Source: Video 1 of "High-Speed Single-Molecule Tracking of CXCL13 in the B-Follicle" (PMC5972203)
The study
The authors build a high-speed fluorescence microscope and tracking software to measure how single labelled proteins, mainly the chemokines CXCL13 and CCL19, move in buffer, Ficoll, collagen and mouse lymph node sections.

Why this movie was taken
It is part of the tests in simple fluids. There are no cells or tissue. The caption says the sample is bovine serum albumin (BSA) carrying the far-red dye Alexa Fluor 647 (3-6 dyes per protein) in PBS buffer; the main text cites this video when discussing chemokine in PBS, so the protein is slightly unsure. Red is the dye signal; white lines are tracks drawn by the software. It is one field, a narrow camera strip, lit by a laser spot about 12 µm wide (full width at half maximum). Recording starts after 260 ms of imaging; the printed clock runs 0 to 99 ms over 154 frames, about 0.65 ms apart, played 100× slower. Scale bar 1 µm.

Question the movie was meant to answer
Can single labelled proteins in plain buffer be detected and followed from frame to frame at this speed?

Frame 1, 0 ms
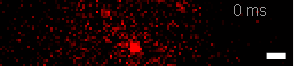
The system is a dilute solution of single proteins in buffer, most likely bovine serum albumin carrying 3-6 Alexa Fluor 647 dyes each, though it could be labelled chemokine. With no cells, receptors or matrix to bind, a protein should be driven only by collisions with water: a random walk with no preferred direction. Albumin is about 7 nm across and, from other work, diffuses at roughly 60 µm²/s, so it should move about 0.4 µm in the image plane between frames and leave the thin focal layer within milliseconds. The smaller chemokine would go faster. The test is whether a protein this mobile yields enough photons per exposure to be found again in the next frame, giving a free-diffusion baseline for tissue.

At the start, one labelled particle is clearly in focus as a compact spot about 0.6 µm wide, a size set by optics and motion blur rather than by the protein. Two fainter clusters near the strip's upper edge may be proteins out of focus or with fewer active dyes. The scattered signal, densest in the laser-lit centre, is probably defocused protein plus detector noise. No track is drawn yet, so one frame cannot distinguish a free monomer from an aggregate or a protein stuck to glass.

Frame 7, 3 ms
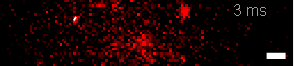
The labelled protein that was in focus diffuses freely and is then lost, which argues against its being stuck to glass. Over about 3 ms its track goes up, turns back, runs sideways and then drops, in steps of roughly 0.1-0.4 µm that end only about half a micrometre from the start. Such reversals fit collisions with water rather than bulk flow. The steps are at or below the expected 0.4 µm, but with so few of them chance, localisation error or a small aggregate could each explain that.

By the last step the spot has dimmed, and one exposure later its track is gone. The protein probably left the focal layer, though bleaching is possible. The broad glow now nearby is centred almost 1 µm from its last position, too far for albumin to move easily in one exposure, so it is probably a different, defocused protein. Meanwhile a second protein brightens near the upper edge, probably by drifting into focus, and a short new track marks a fainter one to the left. Single proteins can thus be followed, but only briefly.

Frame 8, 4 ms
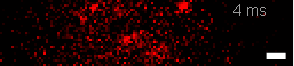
The brightest protein keeps diffusing within the focal layer, while the faint one that had just gained a track is lost. If the compact spot near the strip's upper edge is the same molecule in both frames, which its brightness and isolation make likely, it has moved about 0.3 µm. That is a typical step for freely diffusing albumin over one exposure, though a single step cannot identify the protein. It now lies about one step from the strip's edge, so it could soon leave sideways as well as in depth. No track is drawn on it, perhaps because it is so close to the border.

The faint protein's short track has gone, and the weak clusters nearby cannot be matched to it. In the centre, the broad glow has given way to a diffuse patch and a tighter cluster, each more than 0.7 µm away, so neither is easily the same molecule one exposure later. The tighter cluster instead lies only about 0.4 µm from where the first tracked protein was lost two exposures ago, a comfortable distance for albumin, so that protein may be returning to focus. Crowding and low photon counts, as well as speed, therefore limit how long an identity can be kept.

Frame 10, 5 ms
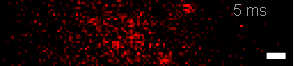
The proteins now mostly change depth, drifting in and out of the thin focal layer as they wander sideways. The bright protein near the upper edge has not left the strip. It ends about 0.25 µm away, slightly back inward, but is much dimmer and more ragged, as expected if it is slipping out of focus; loss of one or more of its dyes could look the same. A displacement this short over two exposures is below the roughly 0.55 µm typical of free albumin, but not rare. Molecules that happen to move little are also the easiest to recognise.

The protein in the central cluster gained a track only about 0.3 µm long and lost it within this interval. Two weak clusters now lie near its last position. The one about 0.3 µm away is the likelier continuation, since reaching the other, about 0.7 µm away, would take an unusually long step for albumin; but both are dim and the match is a guess. The diffuse patch below has tightened into a compact spot, probably one protein rising or sinking into focus.

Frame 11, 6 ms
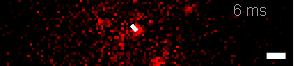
A protein has come into sharp focus in the laser-lit centre, and the software has linked two of its positions into a track about 0.3 µm long. Only weak clusters lay here before, so it probably rose or sank into the focal layer, where the light from its dyes gathers into a compact spot. The track does not say which earlier cluster it was, if either. One step of this length fits freely diffusing albumin but cannot exclude chemokine.

The protein near the lower edge, if it is the same molecule, has moved about 0.4 µm sideways and stayed bright, so it has probably kept close to focus. The dim one near the upper edge has shifted only about 0.1 µm. Its run of short steps could be chance, though a larger, slower aggregate is also possible. Neither edge protein has a track, which supports the guess that spots near the border are excluded.

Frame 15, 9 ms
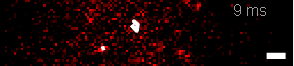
The central protein's track continues for about four more exposures, the longest follow since the first track, yet it wanders little. Allowing for the thickness of the drawn line, its path folds back within a patch about 0.3 by 0.5 µm. Free albumin would typically cover about 0.9 µm in this time, so the path is compact. Chance, a slower aggregate or brief contact with glass could explain this, but so could selection, because proteins that take long steps or change depth drop out of tracks early. The light around the track almost disappears in the last two exposures, when the track barely grows, suggesting drift out of focus or dye loss, though the drawn line hides part of the spot.

The lower-edge protein moves slightly inward as a compact spot, then spreads and fades within about two exposures, as expected from defocusing. Neither it nor the upper-edge protein is ever tracked. The upper one brightens at the very edge at 7 ms and then fades, so it has probably left sideways. A new track about 0.2 µm long marks a small spot to the left, where only weak signal preceded it; a chance link remains possible.

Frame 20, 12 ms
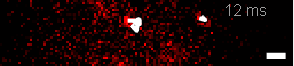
The central protein is still diffusing and still in the focal layer, about 6 ms after its track began. It reappears as a bright spot at the upper right of its earlier path and lingers there for three exposures, then moves roughly half a micrometre to the left over the last two, with a bright spot at the new track end. This fits free albumin's varied steps and argues against lasting attachment to glass, and more weakly against a slow aggregate, unless a link switched to a neighbour. The earlier dimming was probably temporary defocus or the drawn line hiding the spot, since light beside the track recovers.

On the right, a weak cluster can be followed inward from the upper edge, exposure by exposure, for about 0.8 µm before it gains a track, close to what free albumin would cover. Near the lower edge, another protein comes into focus, drifts outward in uneven steps of about 0.1-0.4 µm and probably leaves. It stays bright through all of this yet never gains a track, again suggesting border exclusion. The faint left track vanishes at once, so it may have been a chance link.

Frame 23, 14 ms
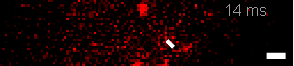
The central protein keeps diffusing, and its track probably ends because it nears the strip's border, not because it loses focus or dye. It first turns back toward its earlier path, then steps roughly 0.6 µm toward the upper edge, ending about 7 ms of tracking. When the track vanishes, a bright, compact spot lies about half a micrometre farther on, roughly 0.4 µm from the edge. If this is the same molecule, it is still well focused and lit, which strengthens the border-exclusion guess and weakens that of glass attachment. Two long steps in a row could also have defeated the linking.

The right-hand protein takes one more inward step of about 0.4 µm, then fades, as expected from defocusing. In the lower centre, two short tracks appear in quick succession, separated by a ragged patch less than half a micrometre from the first. They could be one protein near the focal limit whose track was broken, or two different molecules. Broken tracks would make single proteins seem shorter-lived in focus than they are.

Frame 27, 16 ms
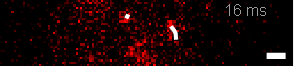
The central protein turns back from the upper border and is tracked again, so it was never lost, only uncounted. If this is one molecule, as its isolation and compact spot suggest, it touches the edge, then wanders inward in varied steps of about 0.3-0.6 µm. A new track starts once it lies roughly 0.7 µm inside, which strengthens the border-exclusion guess. It has then stayed near focus for about 10 ms, long for free albumin but possible by chance; a slower aggregate remains an alternative.

In the lower centre, the tracked protein takes only small steps while another tightens into focus about half a micrometre to its right. The first track then vanishes although its spot stays visible for another exposure, and a new one starts at the neighbour's position and grows by about 0.3-0.4 µm per exposure. With both spots present at once, this is two proteins passing close together rather than one broken track, though swapped identities cannot be excluded. The broad glow below is probably defocused protein.

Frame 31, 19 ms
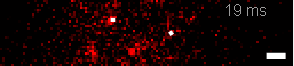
The central protein has probably left the focal layer at last, since its track ends within one exposure with no compact spot left nearby, well inside the border; bleaching would look the same. About 2 ms after it was last tracked, a cluster gathers roughly 0.6-0.7 µm to the left and gains a track. Free albumin would typically cover that distance, so the protein may have returned to focus, but a new arrival is equally plausible.

The right-hand protein takes one more step toward the upper edge, reverses sideways by about 0.3 µm, then barely moves as its light weakens, so the last link may be noise. A new track starts over 0.7 µm away with little light beneath it. Another flashes up far out in the weakly lit flank and vanishes at once. Both are probably chance links, showing that short tracks are weak evidence for molecules.

The opposite failure also occurs. In the lower left, a compact cluster stays in place for two exposures, about 0.75 µm inside the edge, yet is not tracked. The lower-centre glow drifts left, scatters, then gives way to a compact, untracked spot, probably a protein reaching focus.

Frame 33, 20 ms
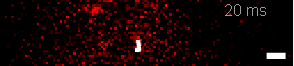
The labelled proteins keep diffusing freely, and the upper-left one outruns its track. It steps about 0.3 µm outward and to the left while linked, then a bright, compact spot appears about 0.6 µm farther on, roughly half a micrometre from the upper edge, with no track. If this is the same molecule, it left neither focus nor the light. A step that long is as large as the longest links drawn so far, so the software may have refused it; nearness to the border could also have hidden it. The earlier suggestion that this track caught a real protein gains support, though not its identity with the old central one.

The untracked protein in the lower centre moves about 0.3 µm to the right, gains a track about 0.8 µm inside the lower edge, then steps about half a micrometre inward, close to what free albumin would cover. To its left, the cluster that had stayed in place tightens and shifts about 0.4 µm, then scatters without a track. The right-hand track vanishes, and another more than 1 µm away lasts one exposure over faint light, again probably a chance link.

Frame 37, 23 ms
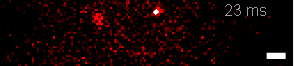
The upper-left protein barely diffuses for about 2 ms, then moves again. It is re-tracked in steps of only about 0.1-0.2 µm, then a bright, ragged spot lies almost 0.5 µm inward, probably the same molecule. Such a run of short steps would be unusual for free albumin. A slower aggregate or brief contact with a surface could explain it, though the later jump argues against lasting attachment.

Being tracked about half a micrometre from the edge, this protein shows that any excluded border can be no wider than that. Its track also breaks as it jumps farther inside, so long steps or changing focus break tracks too.

The lower-centre protein moves slightly inward, then loses its track with no compact spot nearby, probably leaving focus. Two clusters then appear more than 1 µm away, probably new arrivals. The right-hand one gains a brief track and fades; the upper one sharpens and is linked over about 0.25 µm, as expected for a protein drifting into focus.

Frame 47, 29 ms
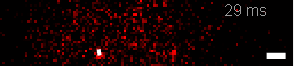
The upper-left protein moves freely again, pauses, then diffuses out of the focal layer. Its new track starts where it lay untracked at 23 ms, so it had been detected there, and a lone detection simply draws no line; the break came from not linking the preceding jump.

It steps almost 0.5 µm inward, shifts only about 0.1 µm over roughly 2 ms, then moves about 0.7 µm left in two exposures as its light weakens. No compact spot remains afterwards, as expected from defocusing, though bleaching is possible. Its net travel of about 1.2 µm in 4 ms fits free albumin despite the pause, weakening the slow-aggregate idea.

The other tracked protein steps about half a micrometre to the upper edge, where it shows as a bright, untracked spot at 24 ms and then fades, so it probably leaves sideways. Right of centre, a weak protein is caught in two one-exposure tracks at 27 and 29 ms with an untracked cluster between them, probably one molecule followed in fragments. The short track near the lower edge lies about 1.2-1.3 µm from where the upper-left protein was lost, so it is probably a new arrival.

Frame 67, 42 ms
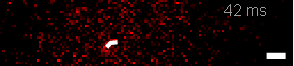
The proteins keep replacing one another in focus, and none can be followed through the whole interval. The lower-edge track is lost at once, but a bright cluster about 0.4 µm nearer that edge is probably its protein. A molecule just inside that area is then linked four times from 31 to 34 ms, in steps of roughly 0.1-0.4 µm along a V-shaped path, and is gone one exposure later. That suits albumin moving out of focus, although bleaching is possible.

In the weakly lit right flank, one track lasts about 2 ms, reverses and shifts almost 0.8 µm. Its start lies over real signal, so it may follow a molecule, although little light lies under its end.

From 38 ms a bright protein hugs the upper edge for over 3 ms, moving in steps of about 0.2-0.4 µm without ever gaining a track. It lies more than 1 µm from the left-hand protein tracked one exposure before, too far for albumin to move so fast, so it is another molecule. Staying bright, slow and untracked, it is strong evidence that the software ignores the border. The final track starts over 2 µm away, so it is probably a new arrival.

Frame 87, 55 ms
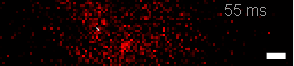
Two proteins now stay near focus for several milliseconds. On the left, a compact spot at 48 ms is linked in every exposure until 52 ms, the longest follow since the central protein. It stays within about 0.3 µm at first, shifts about 0.4 µm, then steps back by a similar amount and is lost. Its net travel of about half a micrometre is below albumin's typical 1 µm, but not rare.

On the right, another is linked from 43 to 46 ms, and a spot remains close by at 47 ms. It vanishes for two exposures; an untracked spot and a V-shaped track then follow in plausible steps, for a net travel of about 1.7 µm by 51 ms. Free albumin would typically cover 1.3 µm, so this fits one molecule seen in fragments, but successive arrivals are possible.

In the lower centre, a cluster at 53 ms lies about 0.7 µm from a protein briefly tracked there, perhaps its source. The cluster weakens, then a bright spot stands in almost the same place at 55 ms; between them nothing shows a continuous stay. The tiny final track marks a real molecule, since a bright, compact spot stood there one exposure earlier.

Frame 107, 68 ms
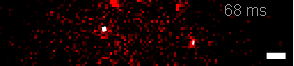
The proteins continue to exchange between the focal layer and the surrounding buffer. The bright lower-centre protein of 55 ms moves on at once: its track steps about 0.4 µm toward the lower edge, and a diffuse glow at that edge one exposure later may be it leaving, which argues against surface contact. The left-hand protein is linked twice more and is gone by 57 ms. At 59 ms a very bright, compact spot appears about 0.3 µm from the first protein's 55 ms position, moves about 0.2 µm per exposure for two links, and is gone by 61 ms. It could be the same molecule refocused, but is more simply a new arrival.

On the right, one protein may be diffusing through the last 6 ms. Two separate tracks, a compact untracked cluster and the final track lie in plausible sequence. The net travel of about 1.4 µm is close to the 1.2-1.3 µm expected of free albumin, though successive molecules could mimic it.

The final left-hand track lies about 0.6 µm from one seen 4 ms earlier, but with no clear spot between them identity is uncertain. Two bright, untracked spots at the upper edge are probably new arrivals.

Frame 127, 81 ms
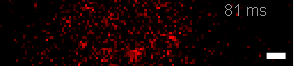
A bright protein wanders in from the upper edge and back again, a free random walk that the software almost entirely misses. It stands at the edge at 68 ms, moves about 1 µm inward by 70 ms in steps of roughly 0.4-0.5 µm, dims, brightens again at 72 ms and returns to the edge by 75 ms. If this is one molecule, as the nearly unbroken chain of spots suggests, it stays near focus for about 7 ms, yet only two links are drawn, at 73-74 ms.

The left-hand track continues for over 2 ms from where it lay at 68 ms, covering about 0.9 µm in uneven, turning steps, close to the 0.8 µm expected of free albumin, with a bright spot at its end. The right-hand protein fades by 70 ms, and a track about half a micrometre away at 72 ms may be its return.

A molecule in the lower centre appears at 76 ms, is tracked at 77-78 ms and persists as a dim cluster until 79 ms, shifting less than 0.3 µm in about 3 ms, a slow stretch that chance could explain. From 79 ms no track is drawn, but ragged clusters at 81 ms suggest proteins partly out of focus, so the gap is not an absence of protein.

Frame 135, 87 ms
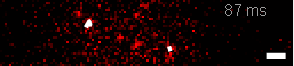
The proteins keep swapping places in focus, and the gap at 81 ms ends at once. The ragged lower-centre cluster gains a tiny track one exposure later, about 0.3 µm away, supporting the view that it was a partly defocused protein. It remains visible in each exposure until 84 ms, untracked but within about 0.3 µm of where it began, drifting toward the lower edge. A brighter spot at that edge at 84 ms lies almost 2 µm away and is a different protein.

Near the upper edge, a protein comes into focus at 84 ms, takes two tracked steps of about 0.5 and 0.3 µm, and is gone by 86 ms, as expected of free albumin leaving focus, though bleaching would look similar. On the left, a diffuse cluster tightens into a tracked protein that moves only about 0.2-0.3 µm through 87 ms; so brief a pause needs no binding. In the lower centre, another cluster stands untracked at 86 and 87 ms. A short track on the right begins over weak signal seen one exposure earlier, so it is probably a real molecule. The far-left flank track lies over almost no light and is probably a chance link.

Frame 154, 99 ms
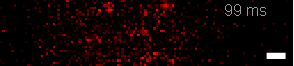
The proteins keep diffusing through focus, and the left-hand one confirms that its pause needed no binding. By 89 ms it has curved about 0.6 µm from its track's start, within free albumin's range; one exposure later no compact spot remains, probably through defocusing, although bleaching would look similar. The right-hand track ends at 88 ms while its spot is still visible about 0.3 µm away, close to the lower margin, and the spot then fades. The lower-centre cluster seen at 87 ms gains a track at 88-89 ms, shifts only about 0.3 µm, and is gone at 90 ms; a diffuse patch nearby at 91 ms may be its return.

Later tracks are brief. Two at 93 ms are gone by the next exposure, the left one over weak signal. The protein tracked on the right at 97 ms is probably the untracked cluster about half a micrometre away at 98 ms and then nearer the upper edge at 99 ms, about 0.8 µm in all and close to albumin's expected 0.7 µm. The movie ends without tracks but with clusters remaining, so protein is still present, although bright spots are now much rarer than at the start. Single proteins can be followed in buffer, usually for a few milliseconds at most.

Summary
Single labelled proteins in buffer are driven by collisions with water, so they random-walk sideways and in depth, and the focal layer constantly exchanges molecules with the solution around it. At 0 ms one protein is in sharp focus; by 3 ms it has turned back on itself and faded. A central protein comes into focus near 6 ms, wanders compactly until 9 ms, then takes steps up to about 0.6 µm until its track ends near 14 ms. It was probably tracked again at about 16 ms. From 19 to 29 ms an upper-left protein pauses, then covers about 1.2 µm in 4 ms and fades. Later, a right-hand protein probably persists in fragments from 43 to 51 ms, a left-hand one is linked from 48 to 52 ms, and another covers about 0.9 µm just after 68 ms. From 68 to 75 ms a bright protein wanders about 1 µm in from the upper edge and back, almost untracked. Pooled over the movie, spot displacements fit free diffusion at roughly 45 µm²/s, much the same over one, two or three exposures, with no clear shared drift. Most losses are probably defocusing or leaving the strip, although bleaching would look similar.

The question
Yes, but incompletely. Bright spots recur close together in successive exposures far more often than in shuffled ones, so real, probably single, proteins are being detected. The clearest tracks are at 0-3, 6-14, 24-27, 48-52 and just after 68 ms. Most others last only a few exposures. Two losses are systematic. Bright spots within about half a micrometre of the long edges are never tracked, whereas about nine in ten neighbouring pairs more than 0.7 µm inside are. Links longer than about 0.6 µm are not seen, so long steps probably break tracks. A few tracks lie over almost no light, as on the right at 18-19 ms, and are probably false. Because a lone detection draws no line, untracked clusters at 99 ms are not necessarily missed. The movement is near the roughly 60 µm²/s expected of albumin and slower than expected for a free chemokine monomer, which favours albumin. It is not proof, because slow, focused molecules are easier to see; nor can the movie exclude small aggregates.

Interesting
1. Some proteins make runs of short steps, notably at 6-9, 20-23, 48-50 and 76-79 ms. These could be chance, small oligomers or brief surface contact. I am unsure, because slow movers are also easier to track. Compare purified monomer with unpurified protein on passivated and bare glass, and simulate free diffusion through the same tracking software.

2. Tracking favours short steps and short lives, because border spots are ignored and long jumps go unlinked. I am fairly confident of the border loss and less so of a linking limit. Diffusion measured from tracks alone could read too low in buffer and be less affected in viscous or tissue samples. Vary the linking distance and use a taller strip.

3. New proteins keep reaching focus through 99 ms, but bright spots become rarer, from about 1.4 per exposure in the first quarter to 0.3 in the last, while dimmer ones still start tracks. Bleaching of some dyes on each protein, outpacing resupply from solution, is the likeliest cause; a slow change of focus or chance is possible. Vary the laser power: lifetimes set by defocusing should barely change, while the decline should slow in dimmer light.

